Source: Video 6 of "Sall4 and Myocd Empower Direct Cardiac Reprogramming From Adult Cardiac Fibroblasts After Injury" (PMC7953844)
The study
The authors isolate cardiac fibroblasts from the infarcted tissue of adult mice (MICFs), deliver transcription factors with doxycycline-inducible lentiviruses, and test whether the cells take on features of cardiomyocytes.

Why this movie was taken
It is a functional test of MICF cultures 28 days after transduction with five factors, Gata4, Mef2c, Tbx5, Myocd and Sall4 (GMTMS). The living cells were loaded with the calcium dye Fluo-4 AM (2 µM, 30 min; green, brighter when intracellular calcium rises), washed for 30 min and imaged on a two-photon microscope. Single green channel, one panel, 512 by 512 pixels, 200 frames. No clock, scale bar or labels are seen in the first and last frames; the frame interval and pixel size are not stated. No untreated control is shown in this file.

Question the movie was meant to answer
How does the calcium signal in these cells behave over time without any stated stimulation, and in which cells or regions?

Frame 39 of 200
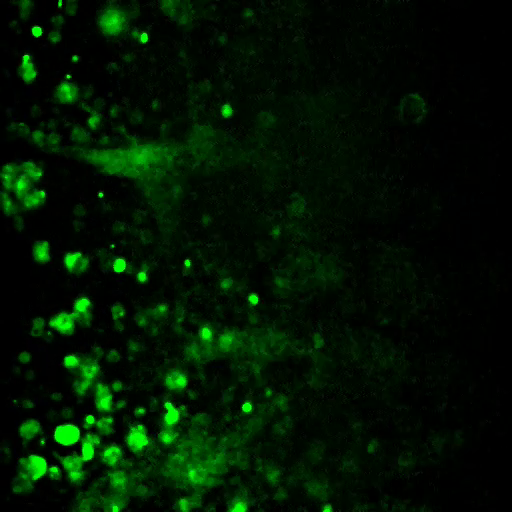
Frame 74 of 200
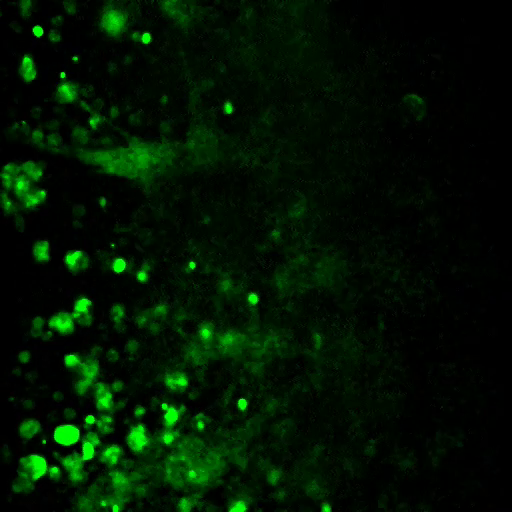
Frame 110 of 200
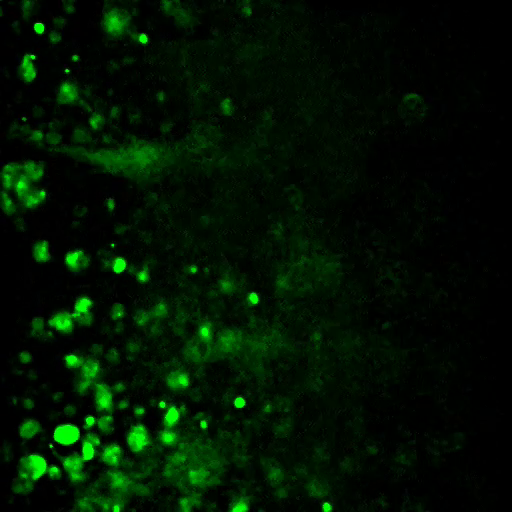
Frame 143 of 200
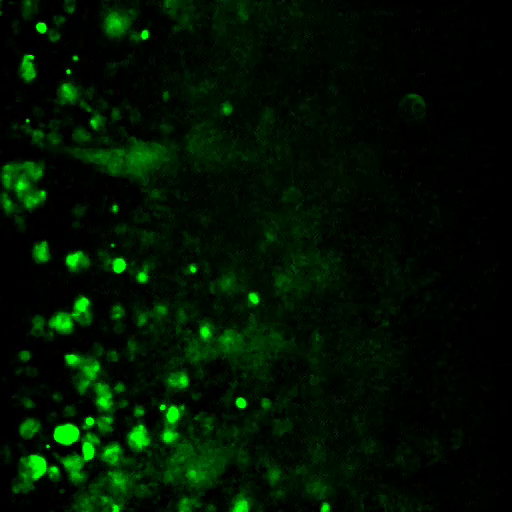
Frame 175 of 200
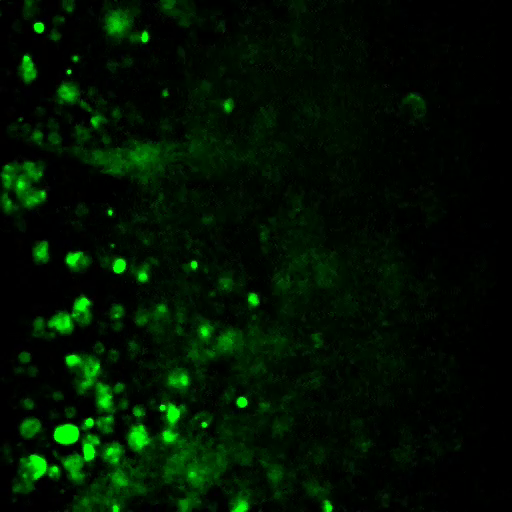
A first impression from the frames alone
A slow calcium programme persists in direct apparent contact with the fast one, without being entrained. The branch holds raised Fluo-4 for about ten frames, bridging its neighbours' low points, near frames 33-42 (seen at 35, 39 and 40), 121-129 (seen faintly at 126) and 162-172 (faint at 165). Onsets are about 88 and then 41 frames apart, and the last plateau is weaker than the first, so this is not a regular subharmonic of the beat. It seems to touch the tapered group but shows no clear beat-locked pulse. In cardiac co-cultures, gap junctions can let fibroblasts follow myocyte voltage passively, so failure to follow suggests weak coupling or no voltage-gated calcium entry. It may be an unconverted or partly converted fibroblast with IP3-driven release. A passing fold or focus change is less likely because neighbouring outlines hold.

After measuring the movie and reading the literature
A slow-pulsing cell ignores its beating neighbours
In one recording of fibroblasts being turned into heart-like cells, one faint cell or branch beside a regularly beating group brightens slowly three times, each time for about two beats, and shows no measurable sign of its neighbours' beat.

What could not be tested comes first: the type of this cell, whether it touches its neighbours, whether it is electrically coupled, and where its calcium comes from. There is no stain, z-stack, drug or clock. The finding rests on one structure with three events in one movie.

Reprogramming cultures are mixtures of beating and silent cells. The movie was offered as evidence that induced cells have spontaneous calcium oscillations. Most of the signal is one shared rhythm: the tapered cell peaks 43 times in 200 frames, every 4.6 frames, and the lower group follows with r = 0.86.

Under the tapered cell a dim triangle brightens at frames 33-40, 121-133 and 160-172, for about two beats each. The distal part rises 10.3, 4.9 and 4.3 grey levels over its surround, 3.6-7.8 times the spread of quiet windows. All three events remain whichever event is used to draw the mask. A mobile speck crosses the upper part in the later two events, and the third event's map matches the first only weakly (r = 0.40), so the third is the least secure.

The branch has no beat in its signal (-0.14 +/- 0.79), although a dimmer cell at the right gives 5.3 +/- 0.8 and thin arms of beating cells give 5-7. Dimness therefore does not explain it. My earlier test of the border was partly circular. Repeated with the beat modelled from other cells only, the tapered cell's body shows no slow rise in 3 of 3 events, but the strip where the two meet shows both signals. Two overlapping cells explain this best; a local release in one cell is not excluded. The beat itself is unchanged during events.

The likely identity, a (myo)fibroblast that has not fully converted, is inference. Slow spontaneous calcium rises are ordinary in cultured myofibroblasts (PMC3653915), and the paper calls conversion incomplete and variable. 'Direct contact' is not shown. 'Not entrained' holds for calcium only; a fibroblast may follow voltage without a calcium rise, so weak coupling does not follow. Three irregular events do not make a programme.

The paper does not describe or plot this (figures 2-4; supplement pages 1, 5, 7). The other movies opened hold no calcium data. What is new is only the setting. The lesson is modest: slow calcium rises can come from a structure that does not beat, so 'spontaneous calcium oscillation' should be reported with the beat rhythm. A z-stack with timed imaging, dye transfer, and staining of the same field would decide it.

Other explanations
1. A process of the beating cell with its own local release: about 10%. For: slow rise reaches its lower edge. Against: no beat in the branch, while thin arms of beating cells show it; no rise in that cell's body, tip, right part or upper arm.
2. Focus or local z-movement of this cell, or an object passing out of plane: about 9%. Against: brightens in place three times, surround steady, drift under 1 px. Not excluded without z data.
3. Moving debris: about 3%. A speck does cross the proximal part in events 2 and 3; the distal part, away from it, rises too.
4. Compression, noise or aliasing: about 3%. Distal events are 3.6-7.8 quiet-window SD; aliasing cannot remove the beat from one structure and leave it in neighbours scanned in the same frames (inference).
5. Immature non-beating iCM (about 15%) and other cell type such as macrophage (about 5%): sub-cases of the leading reading, not separable here.
Passive electrical following of the beat is compatible with all of these; the calcium bound is below about 1% of the tapered cell's swing outside events.

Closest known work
Nearest: PMC3653915 (opened): spontaneous periodic calcium oscillations in cultured rat subcutaneous myofibroblasts (50-140 s), citing about 90 s for cardiac myofibroblasts. Same: slow calcium rises without stimulus. Differs: no beating neighbours, no reprogramming. Left as new: only the setting, one such structure beside synchronously beating iCMs and without their beat.
PMC7771078 (opened): rat cardiomyocytes and fibroblasts with Fluo-4; the two types differ in calcium behaviour. Differs: signals triggered by laser killing.
PMC9652790 (opened): spontaneous oscillations in human cardiac stromal cells, tied to store-operated entry and IP3 receptors. Differs: no beating neighbours.
PMC3935923 (opened): cites that only a fraction of GMT-reprogrammed cells show spontaneous calcium activity. Differs: no slow neighbour in passages read.
PMC6811548 (opened): synchronised calcium transients in beating clusters. Differs: reports followers.
PMC4632504 (opened): co-culture coupling by impedance. Differs: no single-cell calcium in passages read.
Ten searches of open titles and abstracts found no exact match, which is weak evidence of absence.

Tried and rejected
Withdrawn test: in a check the tapered cell's residual was near zero in part by construction, because its own trace was a regressor; it was also slightly negative (-0.08, shifted-null mean 0.02, maximum 0.06). It was replaced in a check by a beat model from the lower groups only, fitted outside events.
Wrong ROI: a first 'beating' box sat on the branch border and gave r = 0.61 with the branch and 3 peaks; replaced in a check. The raw map in a check showed a rise in the tapered cell body in events 1 and 2; with beats modelled it is not significant.
Effect of events on the beat: 7 cycles starting inside events vs 35 outside, interval 4.57 vs 4.60 frames, peak 135 vs 139, trough 64 vs 62; no difference. A 6-3-6 interval run at event 2 is not claimed.
Spread along the branch: half-rise nearly equal in both parts, not resolvable.
A slow rise to the left (frames 137-165) lies among mobile particles and was not used. A one-frame branch rise at frame 98 occurs in the left control box too, so it was treated as noise.

